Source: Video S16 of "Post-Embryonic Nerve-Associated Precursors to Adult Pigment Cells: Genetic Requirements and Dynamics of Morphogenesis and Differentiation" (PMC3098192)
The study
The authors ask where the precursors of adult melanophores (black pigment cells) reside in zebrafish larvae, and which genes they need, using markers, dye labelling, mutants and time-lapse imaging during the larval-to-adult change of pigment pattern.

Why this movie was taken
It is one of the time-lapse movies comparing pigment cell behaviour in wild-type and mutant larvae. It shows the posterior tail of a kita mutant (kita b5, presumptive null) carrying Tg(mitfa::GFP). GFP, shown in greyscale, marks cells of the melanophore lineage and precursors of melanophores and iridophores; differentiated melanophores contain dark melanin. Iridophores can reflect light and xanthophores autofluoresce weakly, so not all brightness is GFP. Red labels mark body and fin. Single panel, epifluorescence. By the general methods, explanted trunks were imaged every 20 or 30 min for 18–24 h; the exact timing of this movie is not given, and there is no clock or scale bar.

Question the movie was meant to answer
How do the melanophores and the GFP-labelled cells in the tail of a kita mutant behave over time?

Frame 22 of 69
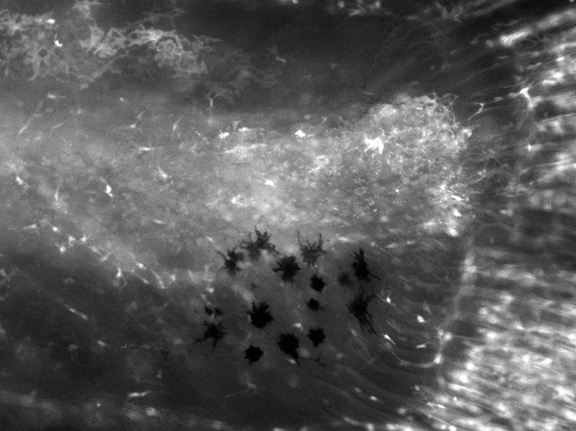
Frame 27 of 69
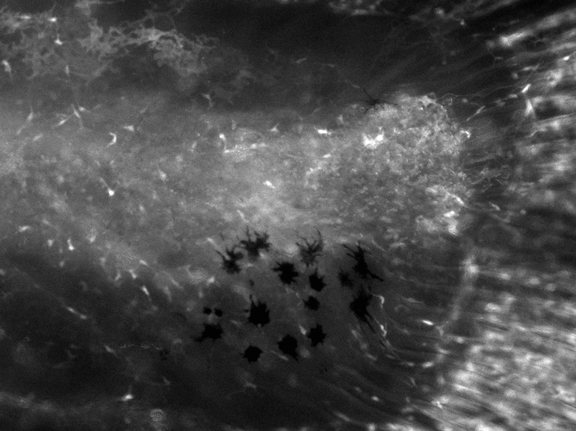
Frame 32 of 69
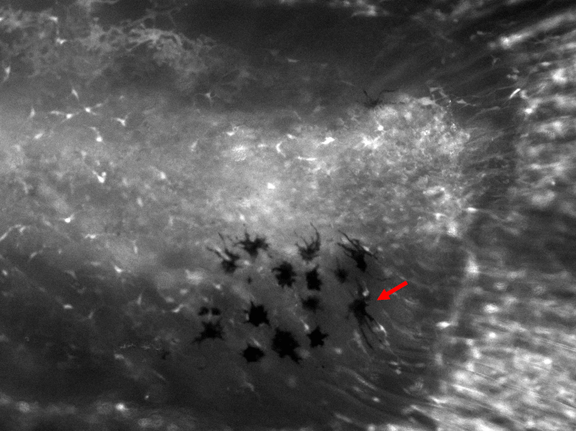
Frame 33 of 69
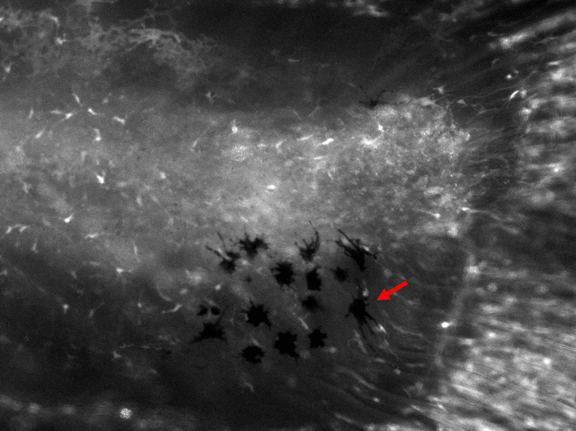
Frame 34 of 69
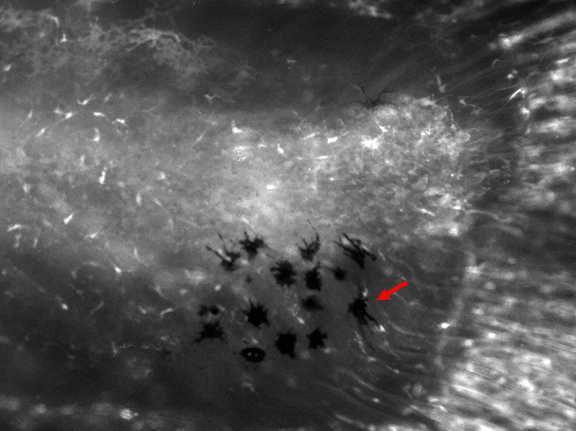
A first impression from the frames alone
Three already melanized melanophores probably divide in one small cluster of a Kita-null tail. Seen: three times, one dark cell opens a pale centre in its melanin, then two dark bodies replace it, separate and persist (about frames 16-22, 34-41 and 45-50). This is about three of roughly fifteen cells in one movie. Known: mature melanophores usually divide rarely and many are binucleate. Inference: without Kita, the remaining melanophores stay proliferative, either because few recruits arrive and local density is low, or because these cells are immature though pigmented. Explant culture could also stimulate division.

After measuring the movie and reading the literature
Black pigment cells divide in a kita mutant
In the tail of one fish lacking the Kita receptor, three of roughly fifteen already-black pigment cells each appear to split into two lasting cells during one recording, which is what the authors made this movie to show and counted in their paper.

Three limits come first. There is no nuclear marker, so division is read from pigment shape. There is no wild-type tail movie to set beside this one. And an attempt to measure melanophore density failed, so nothing here tests why the cells divide.

Within those limits the observation holds. In this one kita-mutant tail, 3 of roughly 15 black melanophores become two. The trunk-ward cell rounds up, shows a pale centre at frame 19 and is two bodies from 22. The fin-most cell opens at 35 and is two bodies from 39. The small mid-cluster cell is a ring at 45-46 and two bodies by 50. The products share the parent's area, move or stay apart, and last to the end of the film. Summed darkness is roughly kept for two cells; in the fin-most it drops by about 30% at splitting and then recovers, so that cell is the weakest case. Repeated opening frames and small drift do not explain the events.

A pale centre alone means little. One unarrowed cell shows two pale dots at frame 34 and remains one cell, and wild-type cells in Video S4 show pale centres too. Lasting separation is the useful sign.

Among five other movies, one more event appears, in the kita tail of Video S11. Video S4, wild type, shows no compact black cell splitting in 50 frames, though one faint cell becomes two-lobed and is ambiguous. S5 and S14 were only sampled. The real comparison is the paper's.

The paper reports all of this. Differentiated melanophores divided at 0.1% in wild type and 14% in kita mutants (N=35), citing this video; Figure 7G shows two examples; the Discussion calls it a 70-fold increase, one of several compensatory responses. The first reader's 'equal wild-type rate' refutation is answered by those numbers.

The cause stays open. The paper's direction is compensation. Immaturity is a fair rival, since thyroid hormone makes melanophores stop dividing and hypothyroid ones continue. My earlier remark that dividing cells lie in the densest part of the cluster is withdrawn. One sampling note remains: 14% of 35 is about five events, and two tail movies already show four, without the paper saying which movies were counted (inference). It is a reason for care, not a finding. Score low.

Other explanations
1. Overlapped cells drawing apart: under 5% for A and C (compact single bodies with a closed or near-closed ring before splitting), about 10% for B, which is large and spidery. A nuclear or membrane label is needed and cannot be run.
2. Melanin fragments without nuclei: about 3%; products are comparable in size, change shape and persist 19-47 frames. In S11 a separate dark cell sheds a tiny dot, so fragmentation does happen, but looks different.
3. Binucleate cell showing its nuclei: happens once in S16 without separation, so it fails for the three.
4. Explant or tail effect: wild-type explants gave 0.1%, which argues against explant alone; but Methods say tails were discarded in the standard preparation, and no wild-type tail movie was available, so a region effect is untested.
5. Immaturity: plausible. Hypothyroid fish keep dividing, less melanized, less often binucleate melanophores. Against, weakly: the three cells are already dark. Untested here.

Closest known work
PMC3098192 (source, opened): same movie, event, genotype, with frequency and wild-type comparison, and a compensatory reading. New after it: nothing established; only that S11 also holds an unarrowed event and that the published rate is about five events.
PMC6588384 (opened, passages): euthyroid melanophores stop dividing and become binucleate, hypothyroid ones keep dividing. Same behaviour, different cause; it cites the source paper.
PMC4853480 (opened, passages): xanthophores divide more when their own type is absent; melanophores spread little even without competitors. Bears on density, does not test kita.
PMC10139689 (opened, passages): KIT signalling in direct differentiation of unpigmented progenitors during regeneration; not division of black cells.

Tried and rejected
Repeated frames, drift and brightness checked and cannot produce the events. Extra unarrowed divisions in S16: none found, only a pale-dotted cell that stays one. First darkness measurement returned nothing and was redone. Automatic melanophore count and nearest-neighbour density: failed by picking up shadows, so no density conclusion is drawn and the earlier claim about crowding is dropped. S11 dark cell shedding a tiny dot: not scored as division. S4 two-lobed faint cell: left ambiguous. Searches found no other report of kita melanophore division.

